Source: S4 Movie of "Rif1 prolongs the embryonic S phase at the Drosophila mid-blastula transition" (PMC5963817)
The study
The authors film living Drosophila melanogaster embryos, with fluorescently tagged proteins, to ask how the length of S phase and the timing of DNA replication are controlled in early development. Rif1 is a candidate repressor of replication.

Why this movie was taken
It follows untreated embryonic cells through mitosis 14 and the start of S phase 15. There is no G1 between them, and at this stage cells no longer divide all together, so neighbours can be at different stages. Green is Rif1-GFP (endogenous Rif1 tagged with EGFP). Magenta is mCherry-PCNA, a replication protein that travels with the DNA polymerase and is used as a live marker of replicating DNA. Single merged panel; spinning disk confocal, 100× oil objective, z stacks every 20 s (shown presumably as projections), 45 frames. The printed clock (h:min:s) runs from 0 to about 14 min 41 s. Scale bar 2 µm.

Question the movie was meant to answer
Where are Rif1 and PCNA as cells pass through mitosis 14 into the next cycle, and how does each signal change over time?

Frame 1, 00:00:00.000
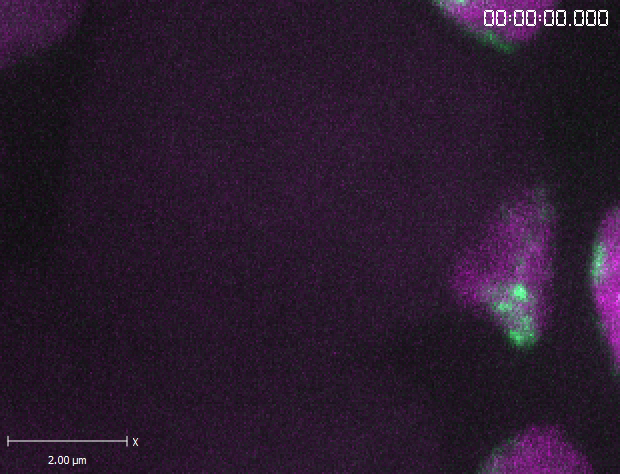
These are cells of a gastrula-stage *Drosophila* embryo, where cycle 14 introduced a long S phase and a G2, and cells now enter mitosis 14 in local groups. In other work, Rif1 recruits protein phosphatase 1, which opposes the kinases that fire replication origins. It collects on satellite-rich heterochromatin and delays its replication (PMC9245680). PCNA is loaded at active forks, so replicating DNA concentrates it into foci, while unused PCNA stays diffuse in the nucleus. With no G1, S phase 15 should follow directly from mitosis, so the test is when Rif1 returns to chromosomes relative to PCNA.

The large central cell, roughly 8 µm across, is most likely already in mitosis. Its PCNA is spread thinly through the whole cell, as expected once the nuclear envelope has become permeable, and no Rif1 stands out where its chromosomes should be. Mitotic kinase activity probably keeps Rif1 off the DNA, though the exact mitotic stage cannot be read without a chromosome marker. The surrounding nuclei keep PCNA inside, so they are in interphase, but of two kinds. Several are small, rich in PCNA and carry bright Rif1 foci, gathered toward one side in the wedge-shaped nucleus beside the mitotic cell. They are probably daughters already in S phase 15, because Rif1 foci normally disperse before the end of interphase 14 (PMC9245680). One nucleus at the opposite side has about half as much PCNA and no Rif1 foci, as expected of G2 in cycle 14.

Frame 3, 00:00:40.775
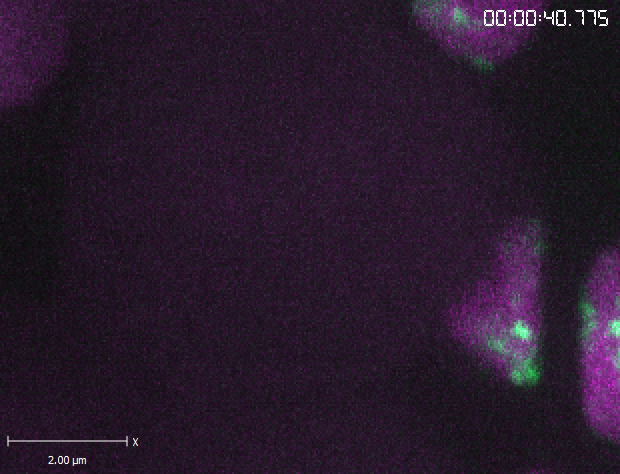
The central cell is still in mitosis, and neither protein has returned to its chromosomes. PCNA remains spread through the whole cell with no nucleus-shaped concentration, and Rif1 marks nothing inside it. This is what continued high mitotic kinase activity would predict: no closed envelope to import PCNA into, and Rif1 probably held off the DNA. Forty seconds is a small part of a mitosis lasting several minutes, so the lack of change does not narrow down its stage.

The interphase neighbours are stable too. In the wedge-shaped nucleus, the bright Rif1 focus and the cluster at its tip keep roughly the same arrangement, which suggests stable heterochromatin domains. PCNA there stays bright and diffuse without clear foci, consistent with S phase 15 that has not reached the satellites, with euchromatic forks too dense to resolve. The neighbouring nuclei shift together by about 0.6 µm, through tissue movement or stage drift, so the extra Rif1 foci in the elongated nucleus are best explained by more of it entering view.

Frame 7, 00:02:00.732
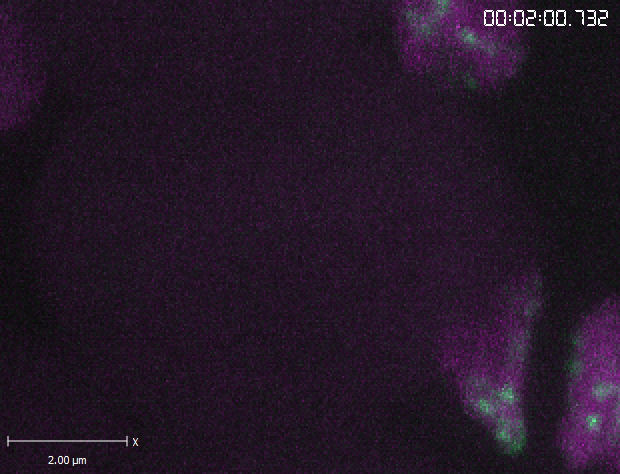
The central cell is still in mitosis 80 seconds later. PCNA fills it thinly and evenly, with no nucleus re-forming, and Rif1 still marks no chromosomes. Mitotic kinase activity has probably not yet fallen enough to let Rif1 rebind or an envelope rebuild. The cell's margin now reads as a broad curve, consistent with mitotic rounding, though a shift in the optical plane could also make the margin clearer.

The small interphase neighbours keep PCNA and clustered Rif1 foci inside bounded nuclei, still as expected of S phase 15 before satellite replication. The wedge-shaped and elongated nuclei move about 1 µm along the mitotic cell, while the nuclei on its far side move less than half that, so tissue deformation probably adds to any stage drift. The wedge nucleus keeps its Rif1 foci in a similar cluster, but its brightest focus fades. Because PCNA also dims there, a change in depth or bleaching explains this better than selective Rif1 release.

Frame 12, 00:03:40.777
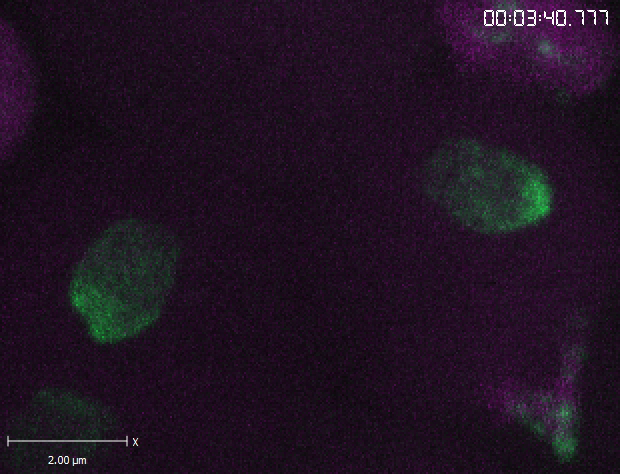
The central cell is finishing chromosome segregation, and Rif1 is returning to both daughter chromosome sets before PCNA does. Rif1 is first faintly visible at about 2:40, on two masses already some 6 µm apart. It then brightens in both almost in step while their spacing hardly changes, so loading becomes detectable in late anaphase or telophase. Falling Cdk1 activity and dephosphorylation of Rif1 probably allow this.

Rif1 covers each mass but is densest on its pole-facing side. Centromeres lead in anaphase, so this edge is probably pericentromeric satellite heterochromatin. PCNA is not enriched in either mass, so import competence for PCNA has probably not returned. Rif1 binding to chromatin explains the difference better than general nuclear import.

A third, fainter Rif1-positive, PCNA-poor mass appears by 3:20 nearby, probably from another dividing cell, fitting local mitotic groups. The wedge nucleus keeps Rif1 foci while its profile shrinks and PCNA dims, most simply because it is leaving the imaged depth.

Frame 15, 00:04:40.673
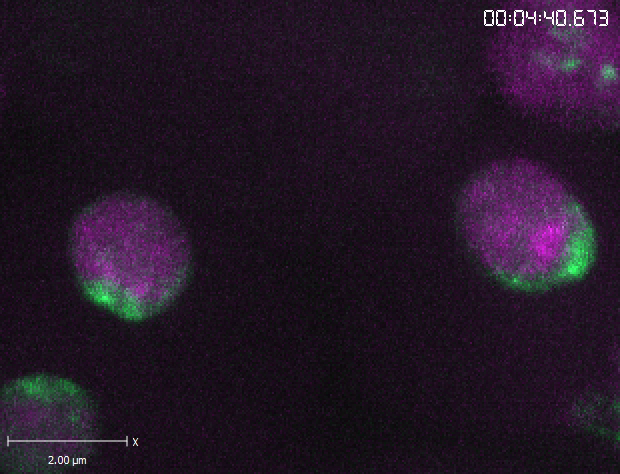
Both daughters have rebuilt import-competent nuclei and are probably starting S phase 15. PCNA is first faintly visible in them at 4:00, about 80 seconds after Rif1, then rises steeply by 4:40 as the chromosome masses swell and round up. Resealed envelopes and resumed import most simply explain this filling, which alone does not prove replication. In one daughter, however, PCNA also concentrates in a patch just inside the Rif1 cap. That could be early forks on DNA beside the heterochromatin, or unbound PCNA in a chromatin-poor pocket.

Rif1 is meanwhile resolving from whole-chromosome coverage into a bright pole-facing cap with a thin rim. It probably leaves euchromatin, or is diluted there as chromatin decondenses, while staying on satellite DNA. PCNA is weakest in the cap, consistent with Rif1 holding back origins there.

The third mass repeats the sequence later: Rif1 brightens and caps one side while PCNA is only beginning to appear. The upper neighbour keeps its Rif1 foci and nuclear PCNA, consistent with a nucleus further into S phase 15.

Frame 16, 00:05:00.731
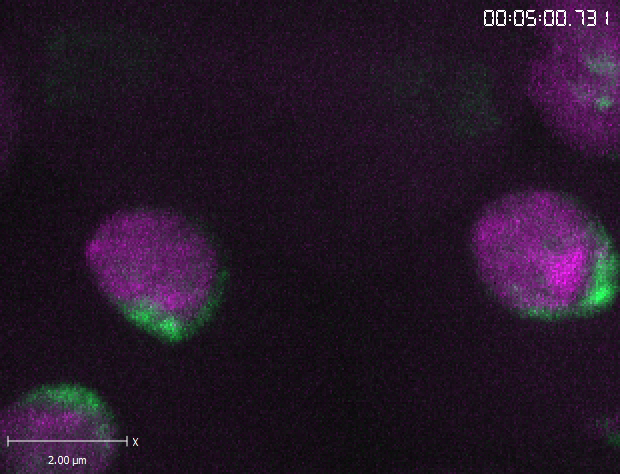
The daughter nuclei keep importing PCNA and swelling slightly. PCNA brightens throughout both within 20 seconds, and Rif1 stays concentrated in the pole-facing cap. In one daughter the PCNA patch beside the cap grows and brightens, yet PCNA remains weak within the cap. This persistence makes a real local enrichment more likely than noise. Its smooth shape and the lack of an equally strong patch in the sister, however, leave early replication and an unbound pool both possible. The separation fits Rif1-bound satellite DNA remaining unreplicated, but does not yet show that Rif1 causes the delay.

The third nucleus also gains PCNA beneath its Rif1 cap, repeating the order of Rif1 first, then PCNA. Two faint Rif1-positive, PCNA-poor masses are now detectable about 6 µm apart, much like the first pair when Rif1 returned. They are probably sister chromosome sets in another late-anaphase or telophase cell. The upper neighbour, with its Rif1 foci, still looks like an older S phase 15 nucleus, and its movement with the daughters suggests tissue or stage drift.

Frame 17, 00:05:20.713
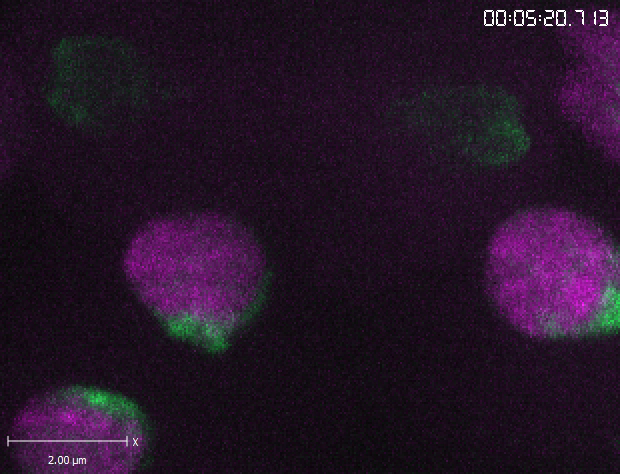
The second sister pair now clearly reloads Rif1 while still excluding PCNA, repeating the order seen in the first daughters. Both masses brighten in Rif1, most strongly on the sides facing away from each other, while staying about 6 µm apart. That supports late anaphase or telophase, with pericentromeric heterochromatin probably leading. Because these cells share the tissue with PCNA-filled daughters, local mitotic exit, rather than a tissue-wide signal, probably sets the timing.

In the first daughters, PCNA fills the nucleoplasm more evenly. The bright patch beside one cap blends into its surroundings as PCNA rises around it, which fits spreading replication, an unbound pool evening out, or a change in depth. The other daughter's Rif1 cap now reads as two clumps, possibly separate satellite domains, with PCNA still weak there.

The third nucleus gains more PCNA, with a small concentration beneath its Rif1 cap, and Rif1 sharpens into a brighter focus within that cap.

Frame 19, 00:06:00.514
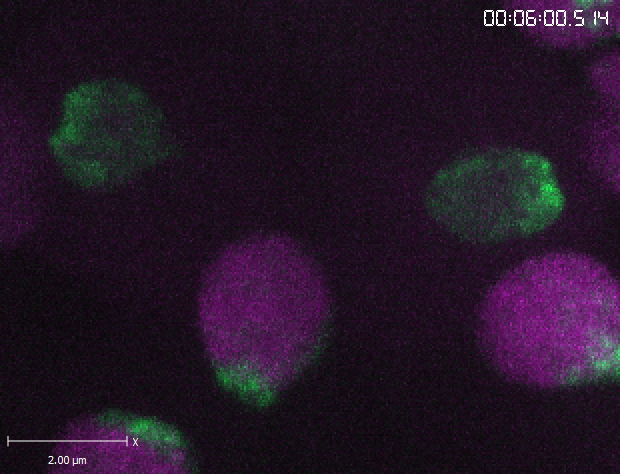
The second sister pair is rebuilding nuclei, with Rif1 loading well ahead of PCNA. Rif1 brightens steadily across both masses, especially on the pole-facing sides. The tapered end of one mass, pointing toward its sister, draws in as the mass becomes a smooth oval, and only a small point remains on the other. These tapers were probably trailing chromosome arms being gathered into the nucleus. PCNA is at most barely detectable inside the oval one, about a minute after Rif1 was first noticed, so import is probably just beginning, roughly as in the first pair.

The first daughters retain Rif1 caps while PCNA evens out and dims somewhat, without sharp replication foci. Losing the bright patch favours an unbound pool or a depth change over stable early replication sites. The apparent two-clump cap now reads as one continuous band, weakening the separate-domain reading. These sisters also move about 1 µm closer together, perhaps through spindle disassembly or tissue deformation.

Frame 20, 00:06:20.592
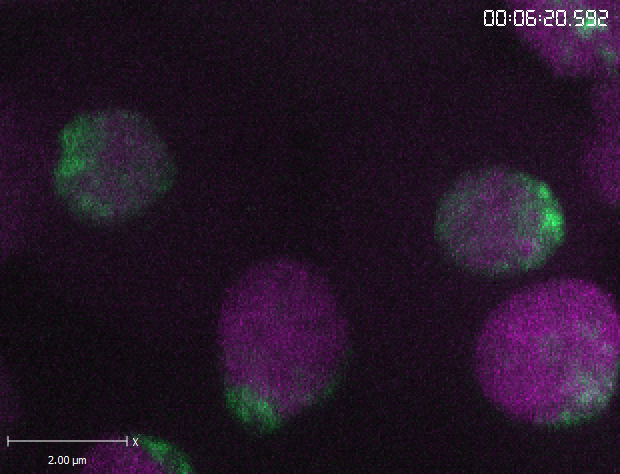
The second sister pair has become import-competent: PCNA is now visible inside both nuclei, about 80 seconds after Rif1 was first detected there. The first daughters showed roughly the same lag, so each cell probably runs the same sequence from its own mitotic exit. Both chromosome masses round up within these 20 seconds, and the last tapered point is gone, as expected if the envelopes are closing around decondensing chromatin. Rif1 stays densest on the pole-facing sides while PCNA fills the rest. In one sister, a small PCNA concentration appears beside the Rif1 cap, resembling the earlier patch in a first daughter. Its recurrence at this stage hints at a real feature, either early forks or a chromatin-poor pocket, but one frame cannot decide.

Among the first daughters, one keeps a compact Rif1 cap. The other now shows weaker Rif1 patches within its PCNA-filled nucleus, overlapping PCNA. Rotation or a change in depth, placing heterochromatin above or below nucleoplasm, explains this more simply than Rif1 release or replication of satellites, since no sharp PCNA foci form.

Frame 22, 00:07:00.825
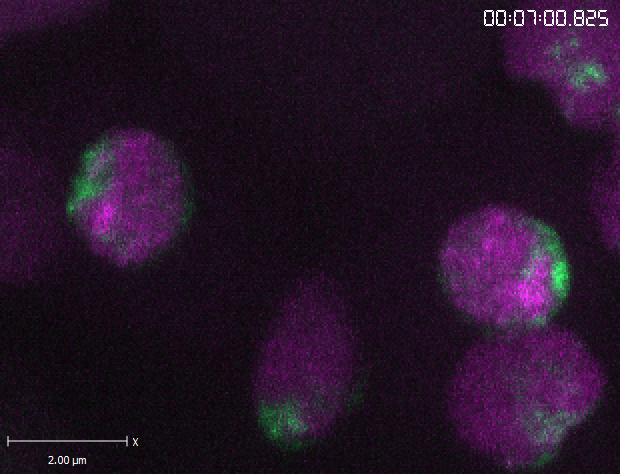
The second sister pair is now importing PCNA strongly and is probably entering S phase 15. In 40 seconds PCNA goes from barely visible to filling both nuclei, which swell slightly, while Rif1 weakens relative to PCNA through the nuclear body and stays in the pole-facing caps. Rif1 is probably being released from euchromatin, or diluted as chromatin decondenses, but held on satellite DNA.

In both sisters PCNA also concentrates just inside the Rif1 cap. One patch builds over successive frames, and its counterpart is clear by 7:00. This matches the earlier patch in a first daughter at a similar time after import began, so depth alone is now a poor explanation. Early forks beside Rif1-bound DNA or a chromatin-poor pocket both remain possible.

The first daughters dim in PCNA, and one tapers in profile; with tissue moving, leaving the imaged depth explains this better than replication ending. The upper neighbour keeps clustered Rif1 foci and bright nuclear PCNA, as expected if it is a daughter further into S phase 15.

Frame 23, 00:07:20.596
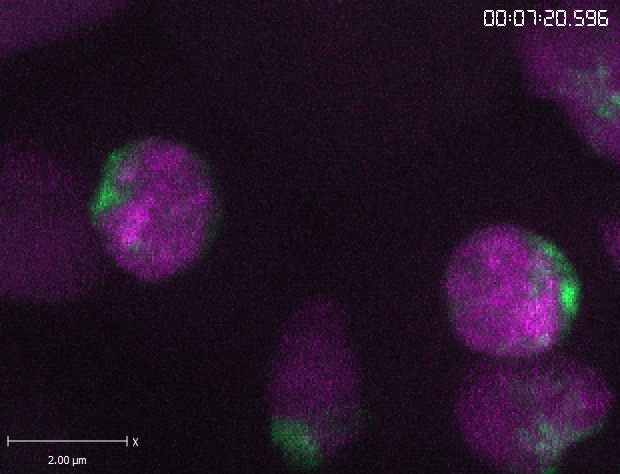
The second sister nuclei are still filling with PCNA while Rif1 stays on the pole-facing chromatin, as expected at the very start of S phase 15. Both swell slightly. In the sister shown close up, PCNA becomes more even, and the faint Rif1 along the side facing its sister weakens while the cap keeps its bright focus. This continues the contrast between bulk chromatin, which is losing or diluting Rif1, and satellite DNA, which probably retains it.

The PCNA patch persists beside each cap, but in that sister it spreads and stands out less as its surroundings brighten, much as in the first daughter. Spreading early replication or an unbound pool mixing into decondensing chromatin could each do this, and no sharp foci decide between them. PCNA stays weakest in the brightest Rif1, so satellite replication is not evident.

The earlier daughters keep Rif1 at one side with dim, diffuse PCNA; with the whole field drifting, this adds no clear new step.

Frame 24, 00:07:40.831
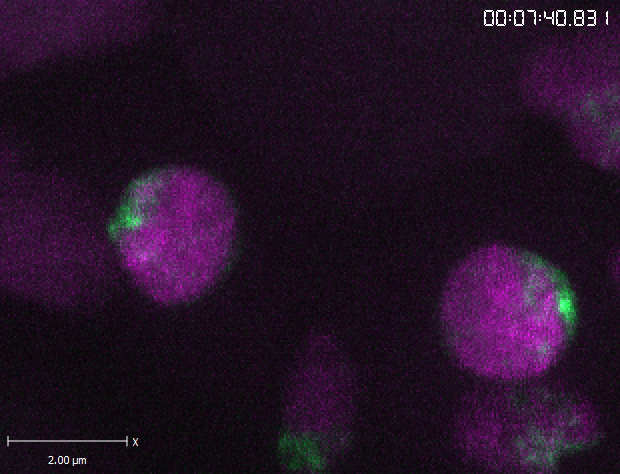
The second sister nuclei are settling into the pattern expected of earliest S phase 15: PCNA throughout the nucleoplasm, Rif1 held at the pole-facing chromatin. The PCNA patch beside the cap flattens sharply in one sister and more gradually in the other, without breaking into foci. The first daughters lost theirs at a similar time after import began, so this is probably a regular, brief step. A pool of newly imported PCNA mixing as chromatin opens explains it simply, although replication spreading through euchromatin, with forks too dense to resolve, could look the same.

Rif1 keeps its bright focus in each cap and PCNA remains weak there, so those satellites show no sign of replicating. The faint Rif1 along the edge facing the sister is now almost gone in one nucleus, consistent with its loss or dilution on bulk chromatin.

The nuclei barely enlarge, and the sisters draw about 0.3 µm closer, as the first pair did after mitosis, though tissue drift may contribute.

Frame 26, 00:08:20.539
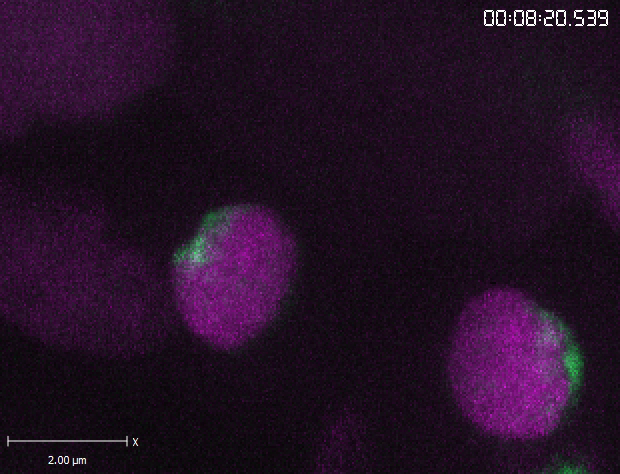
The second sister nuclei have moved past the import burst into a uniform PCNA state, probably early S phase 15, while Rif1 stays confined to the pole-facing caps. The PCNA patch beside the cap is now essentially gone in both, as in the first daughters. PCNA is nearly even without sharp foci, so a mixed unbound pool and dense euchromatic forks remain indistinguishable.

The brightest Rif1 focus softens in each cap, and one cap now reads as two lobes. Some PCNA overlaps the inner edge of the Rif1 domain, but the outermost Rif1 still has little. Decondensing or rotating heterochromatin explains this more simply than satellite replication with Rif1 release, because no PCNA focus replaces the lost Rif1.

Both nuclei lengthen slightly across the division axis, and the sisters draw steadily together, by about 0.8 µm. Late spindle disassembly may contribute, but neighbours beside one sister move the same way, so tissue deformation probably carries much of it.

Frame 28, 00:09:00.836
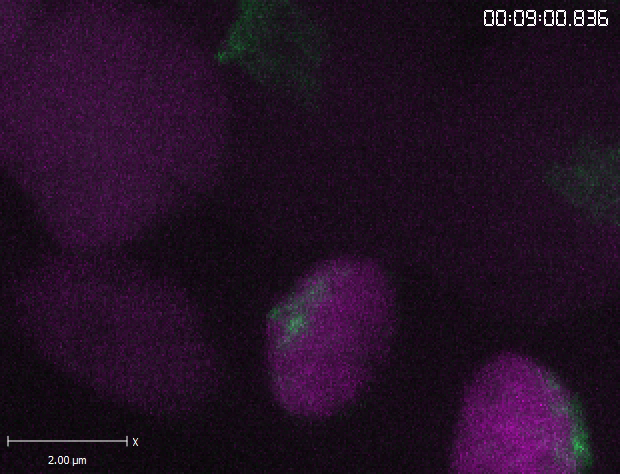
A third pair of chromosome sets is probably leaving mitosis, and once again Rif1 loads before PCNA. Two Rif1-positive, PCNA-poor masses are faint at 8:40 and clearer by 9:00, staying about 6 µm apart with PCNA thinly spread between them. They are probably sisters in late anaphase or telophase, like the two earlier pairs. The better-seen mass is densest on the side away from its partner and tapers toward it, consistent with leading satellite DNA and trailing arms.

In the second sisters, PCNA stays diffuse without persistent replication foci. One Rif1 cap splits into a compact focus, a marginal spot and a weaker streak, with PCNA now visible around them. Satellite domains are probably separating as the chromatin opens, though rotation could also place them inward; satellite replication is still not evident. That nucleus lengthens slightly, and the sisters close by about another 1.3 µm. It outruns its adjacent neighbour, so tissue deformation alone explains the approach less well than I suggested earlier.

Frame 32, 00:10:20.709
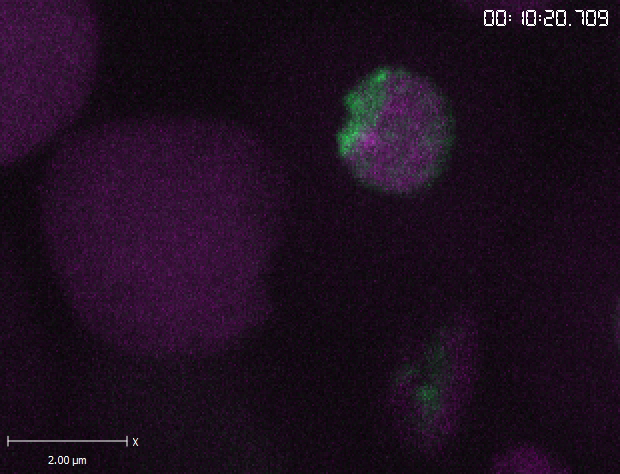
The third sister pair repeats the sequence of the first two: Rif1 loads first, then the nucleus closes and takes up PCNA. In the better-seen sister, Rif1 brightens over the whole angular chromosome mass until 9:40 while PCNA stays excluded. PCNA is first faint inside at 10:00, about 80 seconds after Rif1, and clear by 10:20. The corners smooth into a nearly round nucleus about 2 µm across, as expected if the envelope is sealing around decondensing chromatin. Rif1 resolves into a lobed pole-facing cap with a thin rim. PCNA stays poor in the cap, but a small PCNA patch forms just inside it, as in the earlier divisions, with its cause still open.

A large, foci-free nucleus beside the second sisters is probably entering mitosis at the same time. Its PCNA drops to less than half between 9:40 and 10:00 and is nearly gone by 10:20, yet its faint diffuse Rif1 keeps the nuclear outline. A shift in depth should dim both, so the envelope has probably become leaky to PCNA first.

One second-pair sister keeps its Rif1 focus and streaks as its profile shrinks and PCNA fades. Leaving the imaged depth explains this better than PCNA unloading or completed replication.

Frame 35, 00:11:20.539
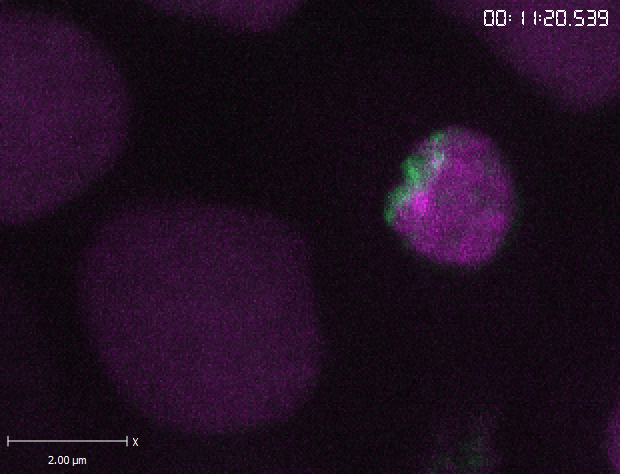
The third-pair nucleus is importing PCNA strongly and is probably starting S phase 15. PCNA rises most steeply by 11:00, then begins to level off, while the nucleus swells from about 2.0 to 2.2 µm across. Rif1 fades by roughly a third from the nuclear body over the same minute but holds its level in the pole-facing cap, which narrows into a few lobes. This again fits Rif1 leaving, or being diluted on, bulk chromatin while satellites retain it.

The PCNA patch just inside the cap brightens and persists for the full minute, so it is a real local enrichment. It remains one smooth area, leaving early forks and an unbound pool both possible. Some PCNA overlaps the cap's inner edge by 11:20, but its outer lobes stay PCNA-poor, so satellite replication is not evident.

The larger neighbours, about 4 µm across, keep even PCNA, less than half as concentrated, with only diffuse Rif1. They are probably in G2 of cycle 14, when the Rif1 foci of interphase 14 have already dispersed (PMC9245680), and show no clear change.

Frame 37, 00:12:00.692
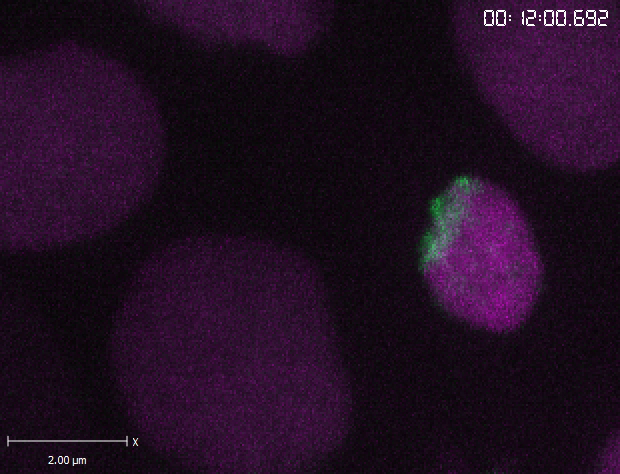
The third-pair nucleus passes from its import burst into a nearly even PCNA state, probably early S phase 15, while Rif1 stays on the pole-facing satellites. The PCNA patch beside the cap is gone by 11:40, about 100 seconds after import was first visible, and does not return. The earlier pairs lost theirs after a similar delay, so this is a regular, brief step. No separate PCNA foci replace it, so both a mixing unbound pool and dense euchromatic forks remain possible.

Rif1 forms a smoother band and then, by 12:00, small outer lobes with a weaker inner zone where PCNA overlaps. The lobes remain PCNA-poor. Heterochromatin is probably loosening and admitting PCNA at its inner edge, or is overlapped in depth; satellite replication is still not evident.

The nucleus also elongates to about 2.7 µm along the cap's general direction, as the second sisters did, through growth, reshaping or rotation. Its fainter Rif1-positive neighbour fades almost completely, most simply by leaving the imaged depth.

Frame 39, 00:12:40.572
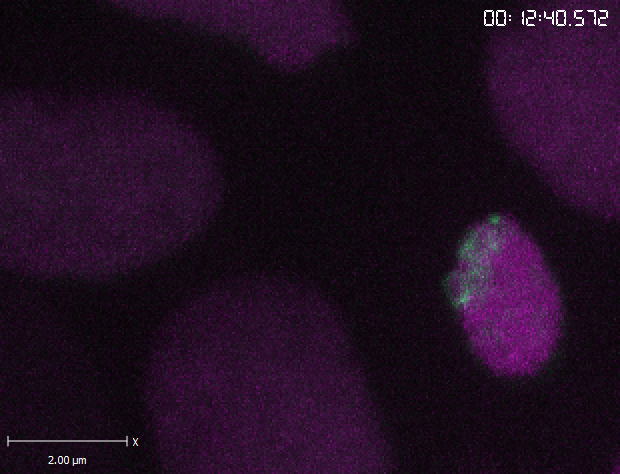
The third-pair nucleus is probably settling into early S phase 15 as its Rif1-bound heterochromatin loosens. The cap stays on the pole-facing side, but its bright outer lobes weaken progressively and Rif1 spreads into a broader, mottled zone. By 12:40 only a spot at each end of the cap stands out, with a thin Rif1 outline around a small bulge between them. Satellite DNA is probably decondensing or rearranging there. Partial Rif1 release, GFP bleaching or nuclear rotation could also contribute, but PCNA holds steady, so the whole nucleus leaving the imaged depth does not explain the dimming.

PCNA stays even through the nuclear body, about 160 seconds after import was first seen. It overlaps the Rif1 zone but remains lower there, with no foci replacing the weakened lobes. Satellite replication is still not evident, as expected if these sequences replicate later.

The nucleus narrows slightly and is now about 2.8 µm long, favouring reshaping or rotation over simple swelling. One large G2 neighbour has lost about a fifth of its nuclear PCNA by 12:40 while its diffuse Rif1 holds, possibly a first leak before mitosis; the others remain G2-like.

